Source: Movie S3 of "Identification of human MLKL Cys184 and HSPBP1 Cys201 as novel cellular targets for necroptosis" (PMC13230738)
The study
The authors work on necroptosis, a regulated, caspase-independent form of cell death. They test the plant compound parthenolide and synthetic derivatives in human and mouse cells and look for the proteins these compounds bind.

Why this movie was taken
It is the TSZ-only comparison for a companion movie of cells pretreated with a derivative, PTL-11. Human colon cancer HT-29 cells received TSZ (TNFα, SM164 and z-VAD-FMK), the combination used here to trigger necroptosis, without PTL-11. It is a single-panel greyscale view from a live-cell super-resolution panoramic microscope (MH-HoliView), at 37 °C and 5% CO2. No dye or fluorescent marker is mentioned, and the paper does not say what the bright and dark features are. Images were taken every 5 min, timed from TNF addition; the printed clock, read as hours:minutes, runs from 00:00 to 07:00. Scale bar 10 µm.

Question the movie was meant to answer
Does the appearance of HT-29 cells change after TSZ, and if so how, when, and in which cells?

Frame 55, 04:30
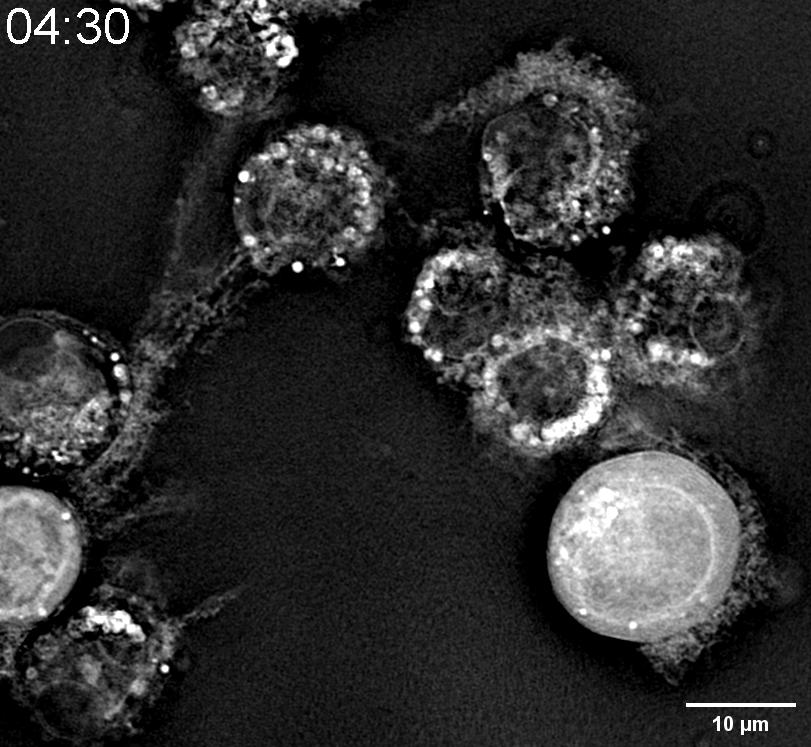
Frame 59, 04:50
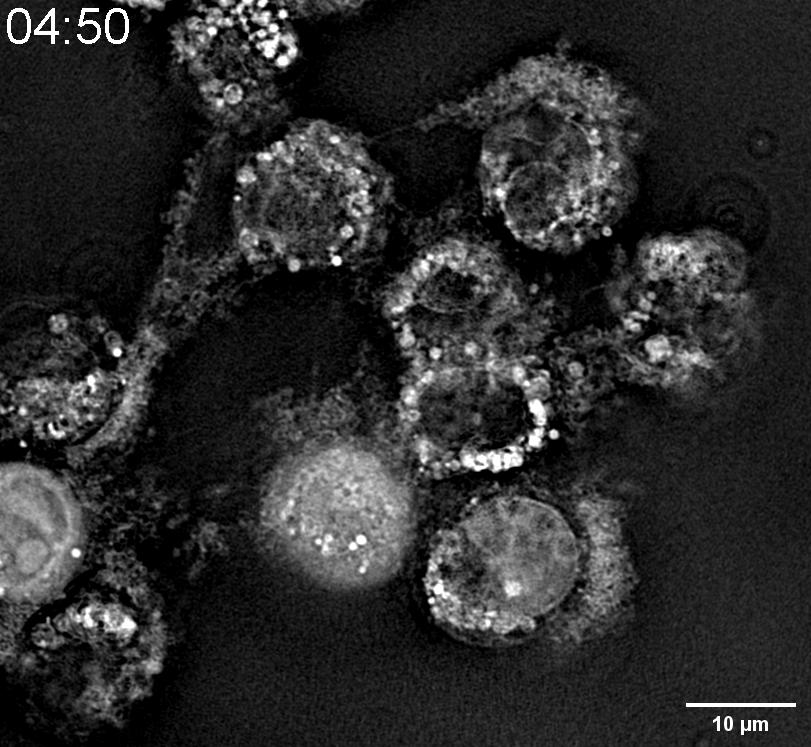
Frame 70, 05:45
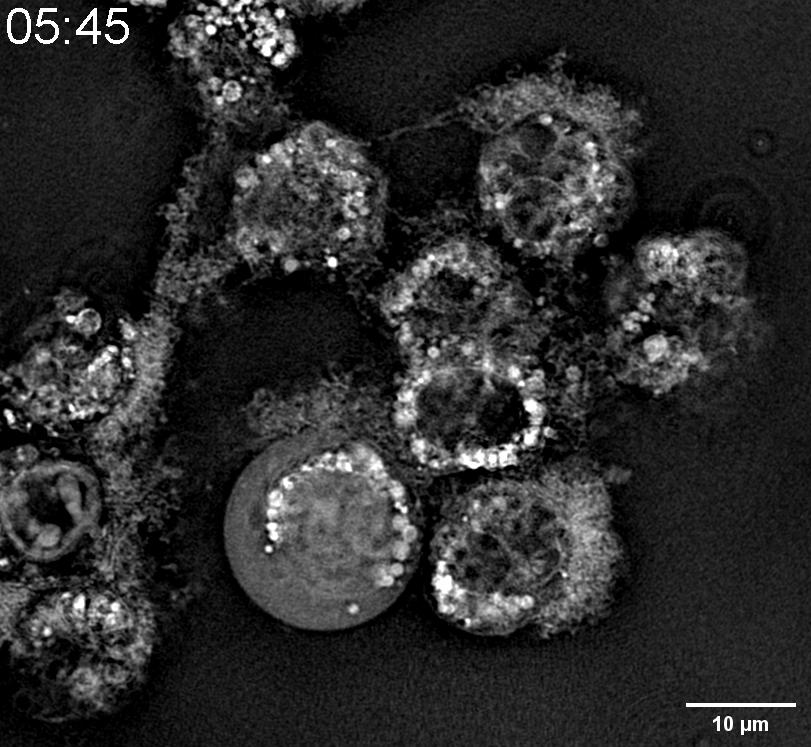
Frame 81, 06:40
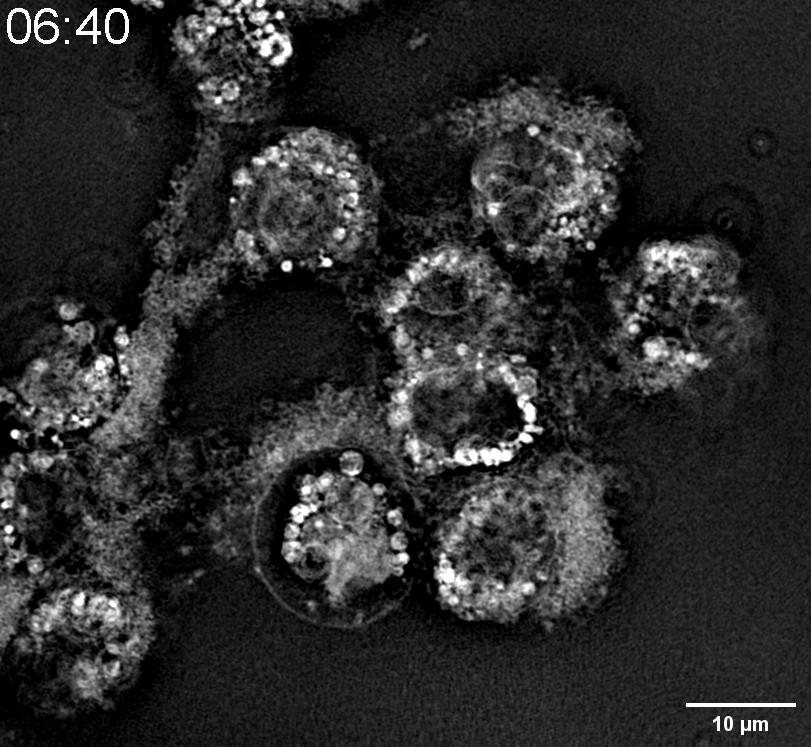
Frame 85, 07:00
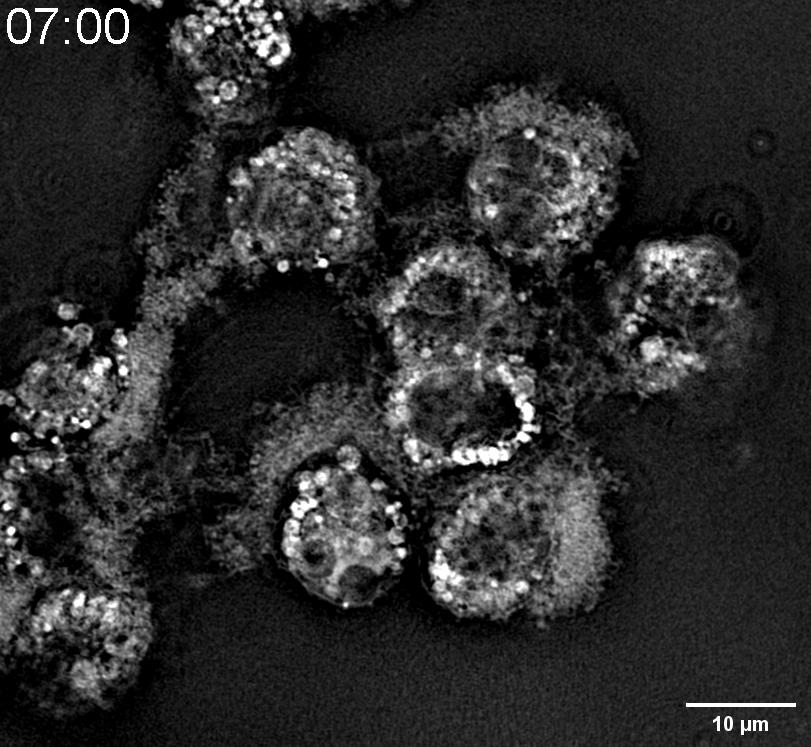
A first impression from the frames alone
A nearly closed membrane ghost outlives its contents and deflates from about 19 to 12 µm. After the rim fades, a thin, almost continuous outline remains for at least 30 min and contracts onto the organelle mass instead of breaking up. A bilayer stretches or recoils only by a few percent, so much of the area must fold, shed or collapse. This suggests limited openings rather than membrane fragmentation. In pyroptotic macrophages, loss of NINJ1 is known to leave persistent balloon-like dead cells; whether low NINJ1 activity explains this HT-29 cell is a guess. Earlier corpses show no comparable clean outline.

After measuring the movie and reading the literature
Emptied dying cell leaves a shrinking membrane shell
In 1 of 15 dying colon cancer cells examined closely, a thin membrane-like outline stayed after the contents had gone and sank onto the remaining organelles over about half an hour; two others showed a partial or brief version of such an empty outline.

What cannot be settled comes first. There is one plane, no membrane dye and 5 min sampling, so neither the state of the whole shell, nor the size of any opening, nor its cause could be tested.

What is seen is a real sequence in 1 of 15 deaths viewed enlarged. The last cell swells for an hour, from 17.2 to 20.0 µm, while its clear cytosol fades from 89.5 to 35 grey levels above the medium. Between 06:25 and 06:30 the lumen signal falls by more than half, and it reaches medium level by 06:40. A thin bright line remains at the cell edge and contracts to 17.5, 16.5, 15.9 and 15.5 µm, ending at roughly 13 µm by eye, creased on the organelles.

Focus is the main worry. After 06:30 the organelle area stays near 72 µm² while the outline goes on shrinking, and distant corpses do not change. But at the step 06:25-06:30, which holds the largest shrinkage, the organelle area drops from 84.4 to 72.3 µm² and the touching right-hand corpse shifts 5.6 px with a correlation of only 0.785. A burst that releases pressure would do this; so would a local change of height. The line is traceable over about half the perimeter, so 'nearly closed' is not shown.

Partial repeats bring the count of empty outlines to 3 of 15. One cell in this movie keeps an outline for about 20 minutes. One of seven S1 cells shows an empty lumen beneath an arc in a single frame. The other 12 show no clear empty outline, though a brief one could fall between frames. Inhibitor-treated cells did not lyse in sampled frames and so cannot test the claim.

The likeliest account, inferred, is local rupture, drainage and collapse of the envelope. The nearest paper opened reports single-site 'membrane blowout' as the most common end of HT29 necroptosis. What is left as new is only the view of one shell shrinking afterwards. The NINJ1 idea is untested: one study says NINJ1 is not required downstream of MLKL and names SIGLEC12, another gives it a partial role.

The source paper's text, Fig. 1E and Fig. 7 do not describe the shell. The picture of Supplementary Fig. 5A could not be opened; its legend marks 'the instant of cell rupture (06:00)', which, if it is this cell, is about 25-30 min before the abrupt loss.

Verdict: a clear single example of a known kind of ending, with two partial companions.

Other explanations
1. Moving optical section, or tilt or height change of this cell through a static shell: about 15%. For: single plane; this cell was out of focus earlier (frames 56-59); at 78-79 the organelle area falls 84.4 to 72.3 µm² and the right neighbour correlates only 0.785 with a 5.6 px shift. Against: far and upper corpses do not change at that step (r 0.979, 0.960), so it is not a whole-field shift, and organelle area is constant while diameter goes on falling from 17.5 to 15.5 µm in 79-82. The 78-79 step is the weak one.

2. Special membrane state, such as low rupture-protein activity (NINJ1 or SIGLEC12): about 8%. For: at least 60 min of swelling with gradual fading. Against: the balloon does empty; one paper says NINJ1 is not required downstream of MLKL, another credits it with a partial role in necroptosis. Neither is measured here.

3. Phase fringe or sharpening halo: about 5%. Against: a thin line that moves independently of the organelles, carries puncta and persists at zero lumen contrast.

4. Nuclear envelope or vacuole: about 2%. Against: it continues the cell edge from frame 78 and encloses the organelles.

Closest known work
NEAREST OPENED: PMC7305196 (passages): HT29 necroptosis, swelling near death, then single-site 'membrane blowout'. Same line, pathway and local-rupture kind. Left as new: only the label-free view of one emptied shell shrinking afterwards; the passages read do not describe it.

PMC12779560 (opened, passages): SIGLEC12 mediates rupture in HT-29 necroptosis; knockdown gives ballooning; NINJ1 stated not required downstream of MLKL. Differs: no knockdown here, and the balloon empties.

PMC10987646 (opened, passages): ferroptotic wild-type macrophages lose balloons and show bleb collapse; Ninj1-/- cells keep balloons. Differs: death type and cell; notes a partial NINJ1 role in necroptosis.

PMC6994697 (opened, passages): label-free phase imaging of lytic death with swelling, rupture and steep mass loss; no deflating shell in passages read.

PMC12613929 (opened, passages): FGD3 couples swelling to rupture; mentions ballooned NINJ1-knockout macrophages; no deflation described there.

Not opened, openings only: PMC10611922 (pyroptotic corpses keep organelles while soluble proteins of any size leave; a close match to an emptied shell) and PMC5682879 (death and lysis separable in pyroptosis).

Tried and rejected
Unseeded polar tracing locked onto the organelle mass and was discarded. Ridge fits for frames 82-85 in a check failed; some edge fits there (66, 70, 71) also missed; seeded tracing replaced them, trusted only for frames 70-82. Fits for frames 62-64 missed the cell and are not used. Display rescaling rejected (empty corner 32-37). Whole-field focus drift rejected; a local height change at 78-79 is not. 'Earlier corpses show no comparable clean outline' rejected as absolute, though 12 of 15 deaths indeed show no clear empty outline. NINJ1 as lead explanation rejected as untested. 3D membrane area not calculated: one plane only. If grey level were linear, swelling alone would dilute 89.5 to about 57 by frame 78, against 35 measured, which hints at leakage before rupture; linearity is unknown, so it is not claimed.

